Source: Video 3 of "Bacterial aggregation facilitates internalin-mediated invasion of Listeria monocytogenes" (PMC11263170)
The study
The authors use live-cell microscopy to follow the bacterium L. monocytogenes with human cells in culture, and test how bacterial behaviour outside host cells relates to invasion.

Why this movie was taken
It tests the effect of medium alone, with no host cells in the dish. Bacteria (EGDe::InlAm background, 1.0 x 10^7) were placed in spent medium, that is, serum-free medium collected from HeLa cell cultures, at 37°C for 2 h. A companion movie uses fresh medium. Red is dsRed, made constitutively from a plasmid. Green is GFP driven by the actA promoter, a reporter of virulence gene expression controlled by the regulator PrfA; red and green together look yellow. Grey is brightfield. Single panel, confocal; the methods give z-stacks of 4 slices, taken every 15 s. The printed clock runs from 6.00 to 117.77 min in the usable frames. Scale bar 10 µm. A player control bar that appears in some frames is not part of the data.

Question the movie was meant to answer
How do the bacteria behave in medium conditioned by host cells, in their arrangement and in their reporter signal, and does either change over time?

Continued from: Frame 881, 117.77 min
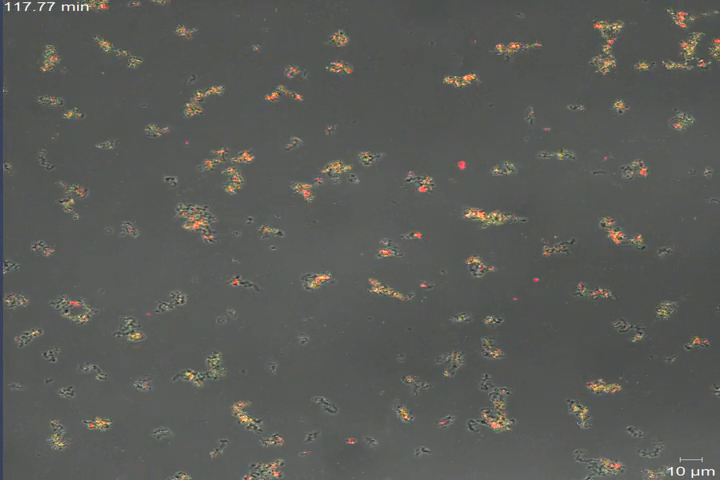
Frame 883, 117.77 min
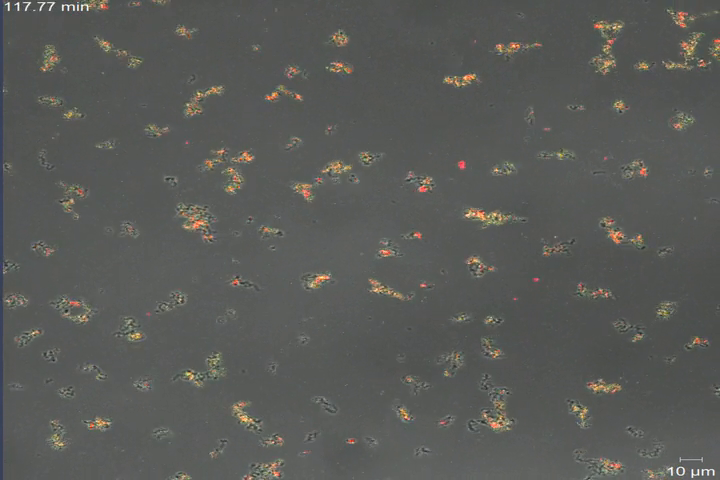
The bacteria show no new behaviour here, because the clock still reads 117.77 min and no biological time has passed. Even the loose dsRed-bright bodies and the smallest free groups, which moved between earlier time points, hold exactly the same positions. This is the final image repeated, so the stillness does not mean that the aggregates have become fixed, that adhesion has strengthened or that link exchange has stopped. The unchanged *actA*-reporter pattern likewise says nothing about whether PrfA activity has levelled off.

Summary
*Listeria* rods with no host cells in the dish went from a dispersed population to a clustered one in HeLa-conditioned medium. At 6 min nearly all were singles or pairs. Settling probably brought more cells together by about 22 min, when roughly 390 separate bodies were in view, and short strings and small groups formed by 36 min. The covered area levelled off from about 50 min while separate bodies fell to about 150 at the end, so later growth came mainly from groups joining and leaving wider clearings. Cohesion was weak: between about 68 and 118 min groups joined, folded, broke and rejoined within minutes. Thin necks, bridges and tails failed, while broad clusters with many contacts generally lasted. Some division without separation could add to the strings.

The *actA* reporter stayed at background until about 30 min, became detectable in grouped cells from about 36–50 min, then rose stepwise to the end, with a flat stretch at about 98–107 min. The rise holds among cells of equal dsRed brightness, so stacking alone does not explain it. It suggests growing PrfA-dependent output, unevenly shared among cells.

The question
The bacteria aggregate in conditioned medium, and their *actA*-reporter signal rises; both change over time. The arrangement is clear: fewer, larger bodies with wider clearings from 50 min onward. The reporter rise is also clear in clusters, but the small bodies that remain free stay near background. Both reporters image more weakly toward the lower left throughout, so dsRed-dim cells there need not lack the plasmid.

The fresh-medium companion supports a role for conditioning. There, rods keep accumulating to a higher density, separate bodies increase from about 120 to 450, and the spaces fill in instead of clearing; contacts are mostly small groups expected of crowding. Crowding alone therefore does not produce the large aggregates seen here. The authors' caption reports *actA*-reporter upregulation without aggregation in fresh medium; in that pale rendering I could not confirm the GFP rise. The two movies show an association with conditioning but not which host product, or missing nutrient, is responsible.

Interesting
First, small groups and detectable reporter appear in the same window, about 30–50 min. GFP maturation means the promoter probably fired earlier, so the movie cannot order the two. In other work ActA itself holds bacteria together through direct ActA–ActA contacts, including in EGDe (PMC3561219). If fresh medium also induces *actA* without aggregation, ActA expression alone would not suffice. Test Δ*actA* and Δ*prfA* strains in both media, and measure surface ActA over time.

Second, loose dsRed-bright bodies show little GFP throughout, while equally dsRed-bright cells overall, mostly in clusters, become strongly GFP-positive; several loose bodies met clusters without staying. They could be a PrfA-low, poorly adhesive or damaged subpopulation. I am confident the difference exists, but unsure that low reporter causes poor joining. Track single cells with a viability dye, and sort by GFP before testing aggregation.

Third, strings stay intact while their links to clusters hinge and break, as near the centre at 84–105 min and when the large aggregate's arm broke off whole at about 85 min. Bonds within strings may be incomplete divisions, and those between groups weak surface adhesion. I am confident of the reversibility, but guessing about the bonds. Label membranes and septa, block division, and compare breakage under controlled flow.

